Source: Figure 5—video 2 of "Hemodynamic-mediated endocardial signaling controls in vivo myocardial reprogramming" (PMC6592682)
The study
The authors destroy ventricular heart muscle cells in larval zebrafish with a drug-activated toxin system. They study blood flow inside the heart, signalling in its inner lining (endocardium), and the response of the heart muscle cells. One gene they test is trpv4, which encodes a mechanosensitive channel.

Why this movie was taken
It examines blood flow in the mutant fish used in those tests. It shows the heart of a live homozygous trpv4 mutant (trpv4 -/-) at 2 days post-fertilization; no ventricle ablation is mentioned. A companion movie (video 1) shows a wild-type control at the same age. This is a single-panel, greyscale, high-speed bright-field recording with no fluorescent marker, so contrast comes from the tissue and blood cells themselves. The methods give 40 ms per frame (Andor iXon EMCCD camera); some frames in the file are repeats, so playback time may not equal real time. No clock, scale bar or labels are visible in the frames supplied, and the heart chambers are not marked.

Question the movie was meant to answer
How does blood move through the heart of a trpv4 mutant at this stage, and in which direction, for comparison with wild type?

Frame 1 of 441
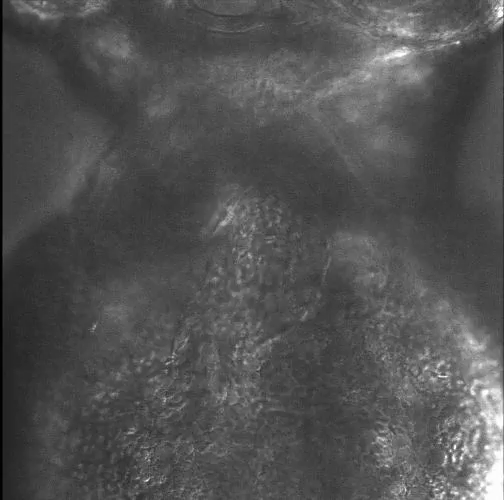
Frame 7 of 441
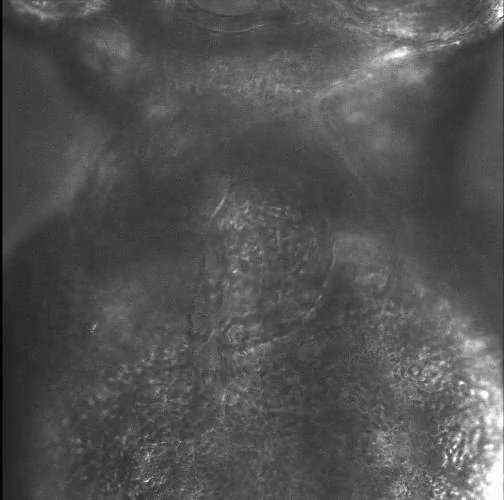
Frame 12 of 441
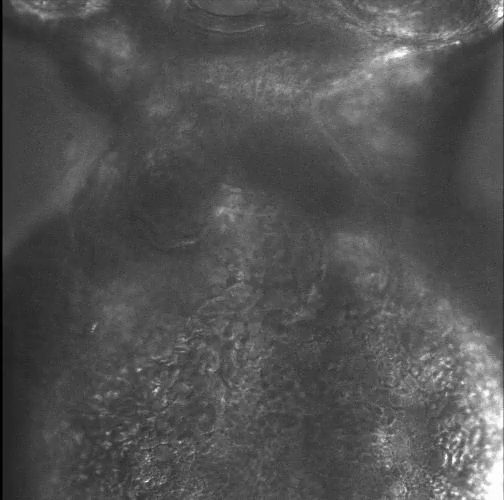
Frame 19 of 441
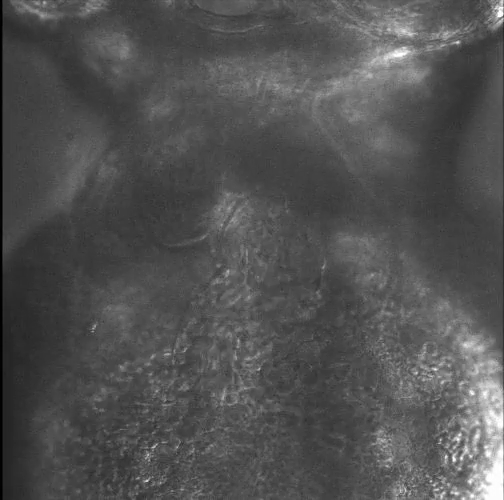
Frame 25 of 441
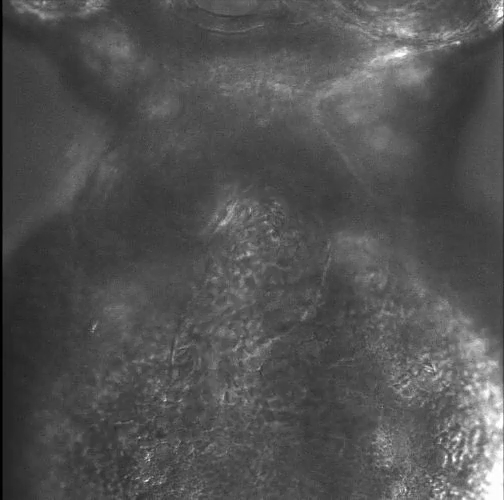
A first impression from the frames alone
The canal line moves headward in two speeds, creeping through atrial filling and then jumping just before it vanishes. Seen: in the kymograph each beat has a thick, gently sloped trace lasting roughly nine frames, then a thinner and much steeper one lasting about two frames, then loss of the line. The stills agree: the line is broad and multiple in early refilling (25, 51) and single, thin and further headward late (7, 101, 126, 151). The summary suggests the filling atrium carries the canal passively, but blood in the dome was described as slowing late in filling, so passive carriage predicts slowing rather than a late jump. Inference: a second force may act at the end of filling, such as ventricular relaxation pulling the canal headward, the onset of canal or atrial contraction, or lining that seals and then slides as one sheet. A sloped line moving sideways across the sampling line would exaggerate the vertical speed.

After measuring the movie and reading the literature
Heart canal jumps when the atrium starts squeezing
In one two-day-old mutant fish heart, the junction between the chambers creeps toward the ventricle and then, in all 17 beats scored, abruptly moves about three times faster at about the time the inflow end of the atrium begins to squeeze; one normal heart also re-accelerates, in 18 of 18 beats, but what pushes or pulls the junction is untested.

The two-day zebrafish heart has an atrium fed from the yolk side, a narrow canal and a ventricle. The first reader saw a bright line at the canal creep and then jump each beat. Chamber labels in the author response image place it at that junction.

What is not tested comes first. These files cannot separate a push by the atrium from a pull or release by the ventricle, and the one coupling test available, beat-to-beat timing of inflow wall and line, was not significant (r=0.24, p=0.34).

What is seen is solid for one mutant fish. With repeated frames removed and the line followed along its own normal, 17 of 17 beats show 1.06±0.08 and then 3.42±0.08 px/frame, with a sharp hinge. The line is continuous across it. The fast part lasts about four unique frames, not two, because the sloped line exaggerated the vertical jump, and it heads toward the ventricle.

At the kink the inflow-side atrial wall starts to move inward. Its onset leads in 17 of 17 beats, and in 15 to 17 of 17 when the reading is varied, with a median lead under one frame. The far atrial wall goes on outward for about a frame and retreats some five frames later. That order fits a squeeze starting at the inflow, and published excitation from inflow to canal at 48 hpf. So the jump looks like the start of atrial contraction rather than late filling. Blood in the dome does not speed up at that time.

Ventricular relaxation begins within a frame and is the serious rival. In the mutant the canal-to-outer-wall distance falls during the jump in 17 of 17 beats, which a widening ventricle would not give. Wild type goes the other way: its canal re-accelerates in 18 of 18 beats, from 1.36 to 2.52 px/frame, but the ventricle widens in 16 of 18 beats, or 11 of 18 with stricter tracking, and its outer wall reverses just before. There, relaxation may well contribute. I therefore put atrial push as main driver at 0.55, for the mutant only.

The response videos are copies, so this is one mutant and one wild-type fish, and nothing ties the motion to trpv4. The paper reports only normal blood flow and plots no canal position in the figures opened. Inflow-first contraction is known; what remains new is a modest measurement of how the canal moves.

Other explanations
1. Ventricular relaxation pulls or releases the canal (0.30 as main driver, alone or mixed). FOR: the outer ventricular wall reverses at about -0.6 frame in the mutant; in wild type at about phase 10-11, just as the canal re-accelerates, and there the ventricle tends to widen (16 of 18 or 11 of 18 beats). AGAINST: in the mutant it narrows in 17 of 17 beats, and wall reversal is smooth while the line kink is sharp. Measured on one line in one plane; pressure was not measured.
2. Passive carriage by filling (0.05). FOR: the slow phase runs with atrial expansion. AGAINST: line speed triples while dome cells move headward 4-5 px/frame before and about 3 just after.
3. Canal muscle contraction or sliding lining (0.07). Untestable without labels.
4. Artefact (0.03): repeats, sloped sampling, or a structure entering focus. Repeats removed, motion along the normal, continuous line. Change of depth may still add to the fading.

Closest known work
Nearest: PMC8558220 (opened, passages). Same: at 48 hpf atrial excitation travels uniformly from sinoatrial region to canal. Differs: electrical mapping, no canal position. Left as new: the two-speed displacement of the canal and its timing against inflow and ventricular walls. PMC3751826 (opened, passages): peristaltic atrial wall motion from inflow to canal in systole, described at 20-30 hpf; canal flow and shear at 40-50 hpf; no two-speed canal motion in passages read. PMC7914448 (opened, passages): review, contraction starts at the venous pole. PMC2773122 (opened, passages): direction of flow through the canal at 36-58 hpf. PMC8794269 (opened, passages): valve leaflets and canal forces at later stages. PMC5330030 and PMC4328963 (abstracts only): adult human atrioventricular plane displacement, the known kind; different species and stage.

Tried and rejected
Repeats as cause: rejected. Sloped-line exaggeration: real but not sufficient. Sorting by one fixed period gave zigzags, replaced by alignment to each beat's kink. First hinge script failed. Peak tracking lost the faintest frames, so fits stop when contrast fades. The first per-beat mutant width attempt jumped between two edges about 20 px apart and was replaced by continuous tracking. My earlier statement that wild-type ventricular width is constant is withdrawn: it widens in most beats. Blood speed in low atrium hit the search limit and was not used. A trpv4-specific effect is not supported: wild type re-accelerates too; view and focal plane differ, so magnitudes were not compared between genotypes.

